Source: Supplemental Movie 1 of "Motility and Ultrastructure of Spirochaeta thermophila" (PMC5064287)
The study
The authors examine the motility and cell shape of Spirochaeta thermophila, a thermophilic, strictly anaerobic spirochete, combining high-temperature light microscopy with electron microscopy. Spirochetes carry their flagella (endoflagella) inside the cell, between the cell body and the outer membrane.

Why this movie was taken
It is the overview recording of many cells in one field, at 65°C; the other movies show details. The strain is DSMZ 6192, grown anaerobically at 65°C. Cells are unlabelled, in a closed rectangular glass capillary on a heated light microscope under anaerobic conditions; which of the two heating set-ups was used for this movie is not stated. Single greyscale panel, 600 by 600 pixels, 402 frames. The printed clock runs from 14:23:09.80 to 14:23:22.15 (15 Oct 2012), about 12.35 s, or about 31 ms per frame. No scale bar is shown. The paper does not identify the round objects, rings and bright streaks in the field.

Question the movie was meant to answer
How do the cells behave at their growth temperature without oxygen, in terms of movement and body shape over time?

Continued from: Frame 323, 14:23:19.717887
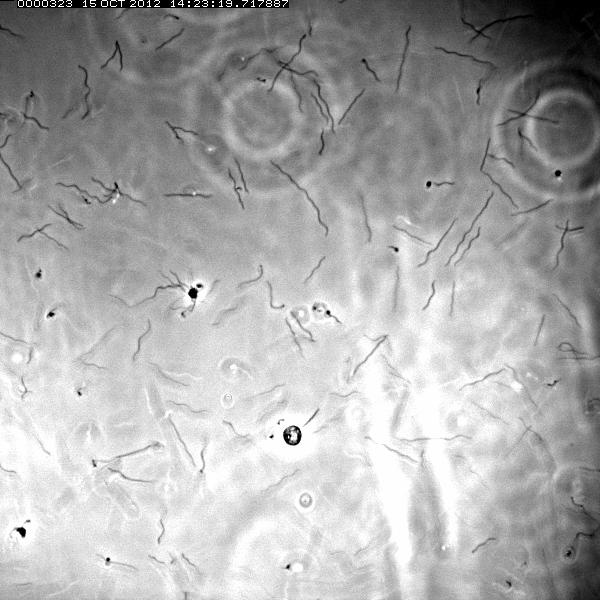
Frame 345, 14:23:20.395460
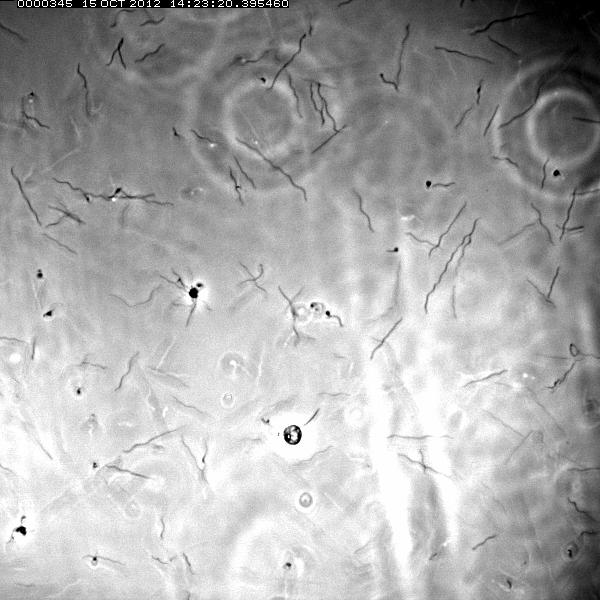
A free cell at the lower ringed body reverses. The cell that had slid past the body's edge goes on for about 0.3 s, slows, and then runs back along its own axis by about two-thirds of its length in 0.4 s. Its free tip stays in view and the cell does not turn round, so it has exchanged leading and trailing ends, as expected if the motors at both poles switched together. The long, steady retreat argues against elastic recoil, although its outline meets a neighbour's late in the interval. A nearly straight cell meanwhile slides into the same crossing on another heading.

The cell that had emerged with a hooked trailing end straightens within about 0.2 s and crosses a neighbour whose own end stays hooked, making an X.

On the central particle, the compact curl opens within about 0.1 s and stays extended for most of the interval, so it was reversible flexing, probably from a brief change in motor coordination. The angular particle turns again while its attached threads change angle, consistent with cells twisting their anchor.

Free cells still run steadily: an upright wavy cell covers about three-quarters of its length, while the long wavy cell advances about half its length.

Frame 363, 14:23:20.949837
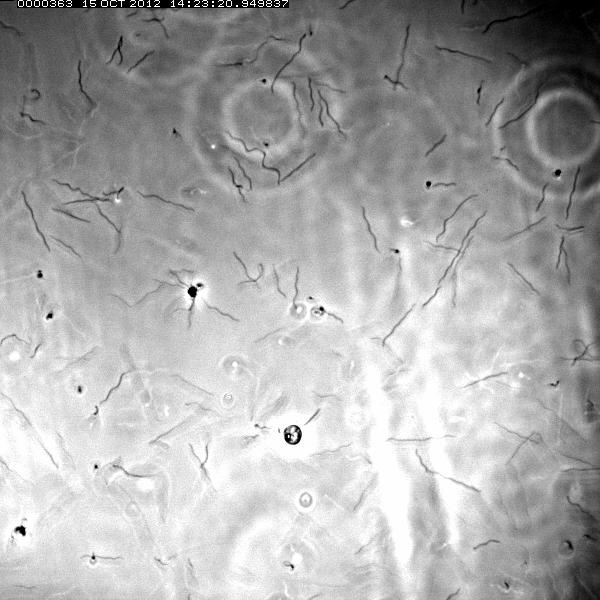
A long swimming cell buckles as its two halves move unequally. Below the upper ring, the thread about twice the usual length keeps its heading, but its front end nearly stops while its rear end comes forward by about a third of its length. The body between becomes strongly wavy and then kinked. Continued drive from the rear against a stalled or reversing front probably bends the elastic body. Another straight cell glides in by nearly its own length to meet it in a V only late, so a collision is unlikely to have started the bending.

At the ringed bodies, the reversed cell keeps backing by about three-quarters of its length and emerges upright on the side it had come from, which settles its reversal. The neighbour it passed, sliding the same way, slows almost to a stop. The paired ringed bodies look round again as cells clear them, favouring overlap.

On the central particle, a wavy thread emerges steadily from one side over about 0.5 s. A cell swimming out from behind the particle fits this gradual lengthening, but an attached cell tipping into focus would look similar. The X beside the particle opens into a Y as its straight limb slides on along its axis, while the other limb keeps its hooked end, so bends can persist.

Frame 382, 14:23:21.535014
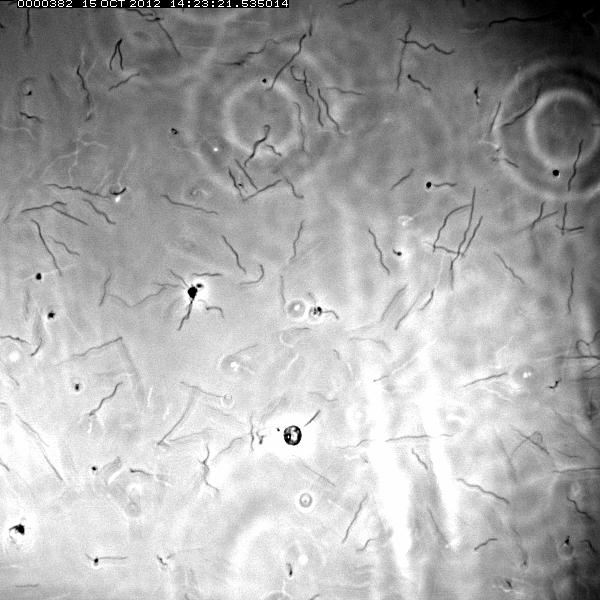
Flexing can fold a long free cell back on itself. Below the upper ring, the kinked long cell gathers into a compact arch in about 0.3 s. It then lies as a darker thread less than half its former length, with two strands visible side by side in places. It has therefore probably jackknifed rather than straightened, and it becomes wavy and looped again by the end. Its partner in the V slides away by about its own length, so collision cannot explain all of this. Opposed drive from the two ends is a more likely cause.

Beside the ringed bodies, a second free cell reverses: the one that had slowed stops, then backs along its axis by nearly half its length without turning round, while the first reversed cell runs steadily on the other way. Reversal is therefore timed separately in each cell.

On the central particle, the oblique cell's free part folds into a hook after about 0.3 s and stays bent, while its neighbour straightens, so their motors appear to act independently. Near this particle, the Y's straight limb slides out by about half its length, while the other stays hooked almost in place, as it has for about 2 s. Elsewhere, a wavy cell runs two-thirds of its length to meet an upright one, and another apparent long thread separates into several cells.

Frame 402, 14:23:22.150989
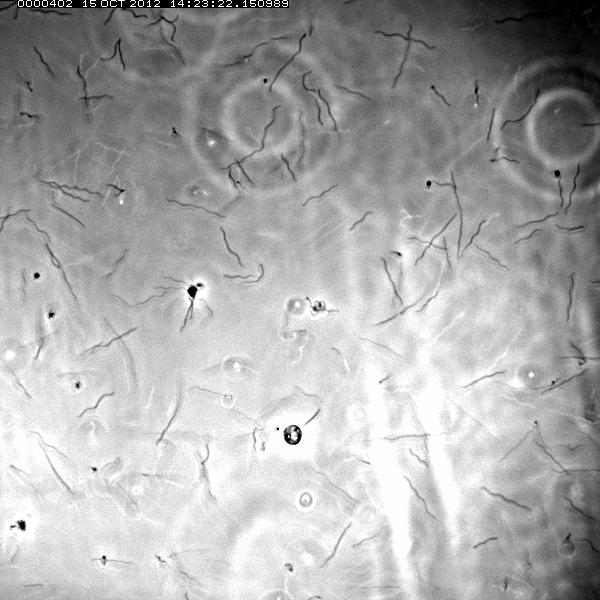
Both attached and free cells curl into closed loops and recover. On the central particle, the oblique cell's hook tightens over about 0.3 s into a small ring, paling as it leaves the focal plane, then reopens over the next 0.3 s. Seeing a loop form shows real curling, so tipping alone cannot explain this cell's shape changes. Its neighbour hooks and straightens again within about 0.1 s, on its own schedule. Probably each cell's two sets of endoflagella switch coordination separately, bending an elastic cell body that recovers once the load shifts.

Below the upper ring, the folded long cell opens out from one end while its other end keeps a small closed loop for about 0.3 s. The loop then unrolls within about 0.1 s, and the cell regains nearly its full length on a new heading. Such folding is therefore reversible, and it can reorient a free cell that no particle holds. The second reversed cell keeps backing toward the ringed bodies and pales, probably leaving focus.

Over about 12 s at 65°C, the population stays motile and slender, alternating among runs, flexing and occasional reversals, without visible mass rounding or slowing.

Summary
*Spirochaeta thermophila* cells swim with endoflagella enclosed in their envelope. In spirochetes generally, these rotate against a flexible coiled body, coupling shape to propulsion; rotation itself is not resolved here. By 14:23:10.5, free cells were sliding lengthwise on different, even opposing headings while large particles stayed nearly in place, so they propel themselves. Runs of about a body length in 0.5–0.7 s recurred throughout, in wavy and nearly straight cells. Some free cells reversed along their own axis without turning round: one at about 13.4 s after a brief bend, one at about 16 s after 0.4 s of flexing, and two near the ringed bodies at about 20.0 and 21.1 s. Free cells also arched sharply (12.8 s), and one long cell buckled, folded on itself and reopened (20.9–22.15 s). Cells crossed and separated, and some left the focal plane, so apparent long threads were often several cells. Cells held at particles swung, hooked and circled instead; one curled into a ring and reopened by 22.15 s. The population remained slender and motile to the end.

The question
The movie answers the question largely for behaviour. At 65°C without oxygen, many cells swim vigorously, reverse, flex and change heading, and their shapes vary reversibly among wavy, nearly straight, arched, hooked and looped. Opposed runs at 19.1–19.7 s show self-propulsion most clearly. The cell that advanced to 13.4 s and then ran back most of its length by 14.2 s shows reversal; it is in the region the study's Movie 3 isolates to show a reversing cell. The long cell at 20.4–22.15 s shows flexing. Visible mass rounding or slowing is absent over 12 s. In spirochetes, opposite rotation at the two ends is thought to drive runs, same-sense rotation to twist the cell, and joint switching to reverse it [PMC7225975]; this fits the sequences here but is not seen directly. Flagellar rotation and handedness are unresolved, and tilting mimics some shape changes. Without a scale bar, absolute speeds cannot be given, and without a control, effects of temperature or oxygen cannot be tested.

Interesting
1. Several cells appear held by one end at the central particle throughout. This could mean polar adhesion, perhaps to a nutrient source. One-end holding is fairly certain; specific adhesion is a guess. Offer inert and polysaccharide-coated beads, and label the poles.

2. Nearly straight cells run about as far as wavy ones. A shallow or rolling coil may suffice for thrust, or projection may hide the wave. The observation is fairly sure, the mechanism uncertain. Test with fast three-dimensional tracking of cells carrying surface beads, and with motor mutants if genetics allow.

3. Some slender cells barely move for the whole movie, including one beside the dark ringed body, while neighbours swim. They may be stuck to glass, de-energised or dead. Their stasis is fairly certain, the cause unknown. Test with membrane-potential and viability dyes, non-stick capillaries and longer recordings, asking whether they resume swimming.

